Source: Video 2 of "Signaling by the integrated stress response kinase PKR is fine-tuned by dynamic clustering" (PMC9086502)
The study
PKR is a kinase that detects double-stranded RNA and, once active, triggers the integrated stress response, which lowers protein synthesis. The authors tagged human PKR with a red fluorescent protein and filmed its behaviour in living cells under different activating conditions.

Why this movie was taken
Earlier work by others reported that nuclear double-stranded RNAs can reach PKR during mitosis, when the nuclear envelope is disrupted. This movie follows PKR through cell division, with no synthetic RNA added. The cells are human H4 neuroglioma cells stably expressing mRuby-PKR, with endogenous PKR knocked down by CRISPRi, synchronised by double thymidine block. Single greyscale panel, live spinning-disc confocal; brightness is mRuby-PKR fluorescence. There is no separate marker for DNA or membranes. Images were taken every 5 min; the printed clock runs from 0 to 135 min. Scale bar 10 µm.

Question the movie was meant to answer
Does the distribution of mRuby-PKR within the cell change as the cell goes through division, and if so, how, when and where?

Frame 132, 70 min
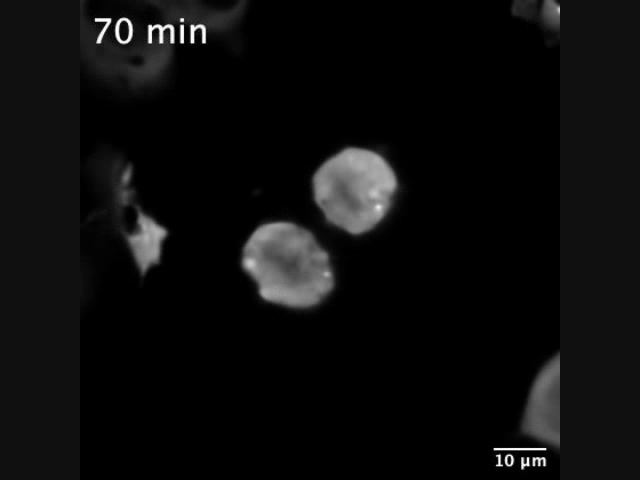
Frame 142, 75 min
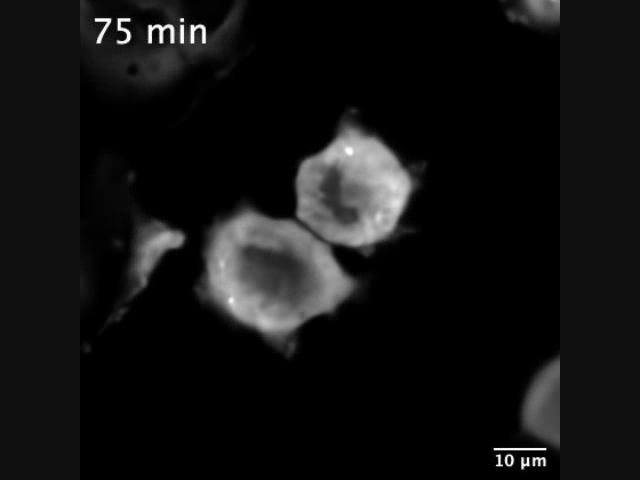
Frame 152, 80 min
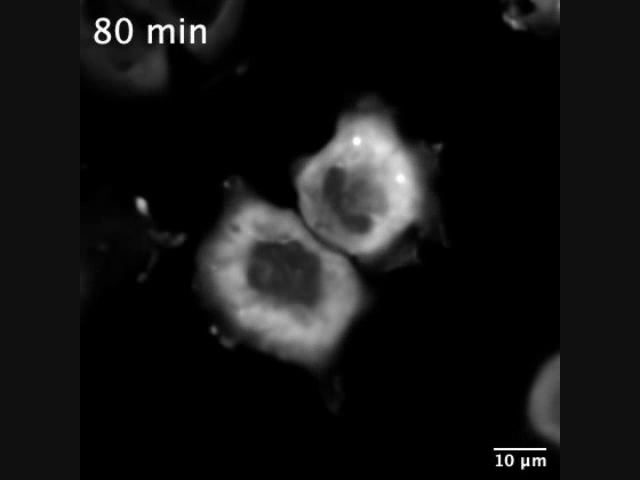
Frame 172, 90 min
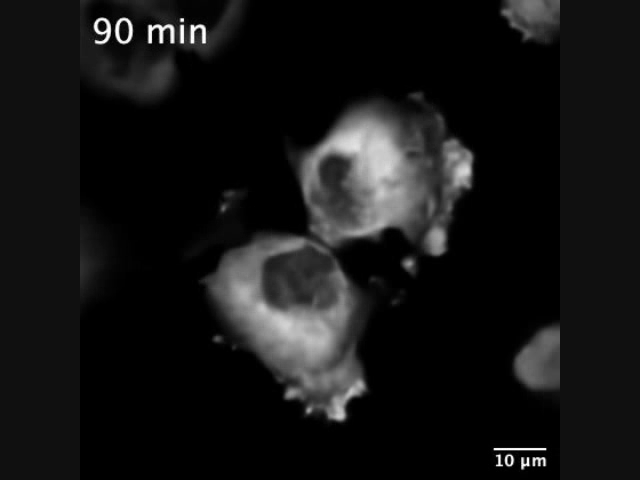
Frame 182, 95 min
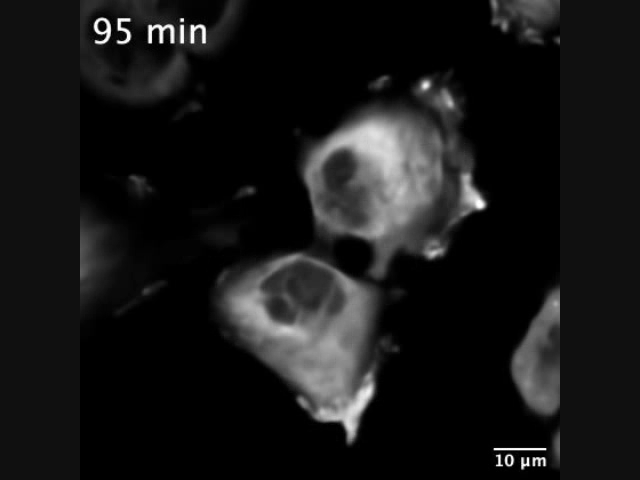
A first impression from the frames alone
PKR foci appear at mitotic exit rather than at nuclear envelope breakdown. Seen: mRuby-PKR fills the cell by 40 min but stays smooth through 60 min. A focus appears with the furrow at 65 min, several are present at 70-75 min, and none are clear at 90 min. The neighbour rounds at 50 min, re-spreads at about 95 min and then shows a bright focus. If mixing with nuclear RNA were sufficient, foci should follow mixing at a fixed delay. Instead they follow division in both cells, although the delays after rounding differ (about 25 versus 45-50 min). Inference: a mitotic state such as high CDK1 activity may block PKR clustering even when RNA is accessible, so that exit releases the block. Known: several RNA-protein condensates dissolve in mitosis and re-form at exit.

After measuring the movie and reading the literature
PKR spots after division: seen, not mitosis-specific
In the one dividing cell filmed whole, bright PKR spots are missing from the four rounded images and appear with the division furrow, as the paper's own figure shows, but the one comparison cell has equally bright spots before it rounds, so the film does not show that mitosis blocks PKR clustering.

The test that matters most cannot be run: there is no z-stack, DNA marker, CDK1 marker or arrested cell. The one that can be run, whether spots follow division in both cells, came out 1 of 2.

PKR is a cytosolic sensor of double-stranded RNA that gains access to nuclear contents in mitosis. In the one cell seen whole, PKR fills the cell by 40 min, shows no spots in 4 of 4 images at 45-60 min, then one at 65 min and four each at 70 and 75 min. Artificial spots like those of the daughters were always recovered in the 45-60 min images, so such spots are truly missing from those planes. Fainter or out-of-plane ones are not excluded: the rounded cell's edge is blurrier (sigma 4.3-4.75 px against 2.7 px at 70 min), and blurred test spots were found half the time or never.

The neighbour, cut off by the frame, was said to form a spot only after dividing. It already carries sharp spots at 10 min, beside an intact dark nucleus, and at 45 min, one image before it is round. Spots therefore need neither exit nor envelope loss, and the comparison of delays has no firm start. While round it shows no compact spot, but so little of it is visible that this means nothing (chance 0.11-0.59).

Counting compact spots by imaged area gives evidence both ways. At the focus rates before division, four empty images have a 0.25-0.40 chance, so no mitotic drop is shown. At the rate of the daughters the chance is 0.02, so a rise after 60 min in this cell looks real, against a pure sampling account. These are a few spots from related images, and the detector is imperfect.

A lag needs no block: poly I:C clusters take roughly 10-50 min in interphase. None of five opened movies shows a dividing wild-type cell, so repetition is not testable.

The paper prints this very cell in Fig. S1H, first arrowhead with the furrow at 30 min after its zero, none at 0, 5 or 10 min, and reads it as clustering during mitosis. A reviewer judged the spots barely above background and proposed that other factors could drive them; the data went to the supplement.

Inference, limited to these two cells: sparse spots occur before and after mitosis, probably more often afterwards. Slow nucleation after mixing is the main rival. A transient mitotic block is possible, about one in eight. z-stacks of many cells with a DNA marker would decide.

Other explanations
1) Mitotic state (e.g. CDK1) blocks clustering, released at exit (about 12%). For: 0 foci in 4 of 4 rounded central images and no compact focus in 9 of 9 rounded neighbour images. Against: the neighbour images sample too little area to count (chance 0.11-0.59); no CDK1 or DNA marker; the two-cell argument fails. Foci before rounding do not refute a strict block between prometaphase and anaphase; they remove the evidence that first appearance is tied to exit.
2) Slow nucleation after mixing with nuclear RNA, about 25-30 min after envelope loss (about 25%). For: the rise after 60 min in the central cell; poly I:C clusters also take roughly 10-50 min in interphase, so such a lag is ordinary. Against: the neighbour's 10 min focus coexists with an intact nucleus, so envelope loss is not needed for every focus; the neighbour's own delay cannot be timed.
3) The points are mainly not PKR clusters but vesicles, ruffles or protrusion stubs (about 8%). For: many 70-75 min foci lie at the margin where protrusions then grow; a reviewer found them barely above background; no phospho-PKR or dsRNA stain. Against: several are round, in the cytoplasm and similar in both cells.

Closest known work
Nearest opened: PMC9086502 (the source): same cell, same onset at the furrow in Fig. S1H. What is left as new is only small: the measured empty rounded images and the neighbour's foci before rounding.
PMC9388085 (opened by keyword passages): PKR foci from endogenous dsRNA (ADAR1 knockdown, <1% of cells; inverted-Alu reporter). Same: PKR foci without synthetic RNA. Differs: no passage on mitosis or cell cycle was returned.
PMC8171060 (opened by keyword passages): cGAS activity is suppressed in mitosis by mitotic-kinase phosphorylation and chromatin tethering. Same logic as the proposed block; different sensor, and no passage on PKR was returned.
Kim et al. 2014 and 2018, cited in the source for PKR activation in mitosis: not opened (a guessed id failed; searches 22, 25, 27 did not return them), so not tested.
Mitotic dissolution of P-bodies (Yang 2004, cited in the source) not opened; searches 24, 26, 33 did not return the primary papers on mitotic condensate dissolution.

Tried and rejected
A difference-of-Gaussians detector called edges and lamellipodia spots; replaced by ring contrast, then by a compact-shape fit with rates. The shape fit itself misses the visible 65 min focus and keeps some ruffle points at 25 min, so its rates are rough. The first injection test used spots narrower than the measured foci and is superseded by a check. Repeated frames and compression rejected as the source of spots. The neighbour's 55 min blob (0.16) sits at the cell corner and fails the shape fit. One 70 min fit in a check failed (sigma 9.4). The upper-left neighbour showed no clear foci or division. V9 checked for a wild-type mitotic cell; none seen in sampled frames. My earlier view that chance and sampling alone could explain the gap was narrowed: it fails at the daughters' rate (P = 0.02).

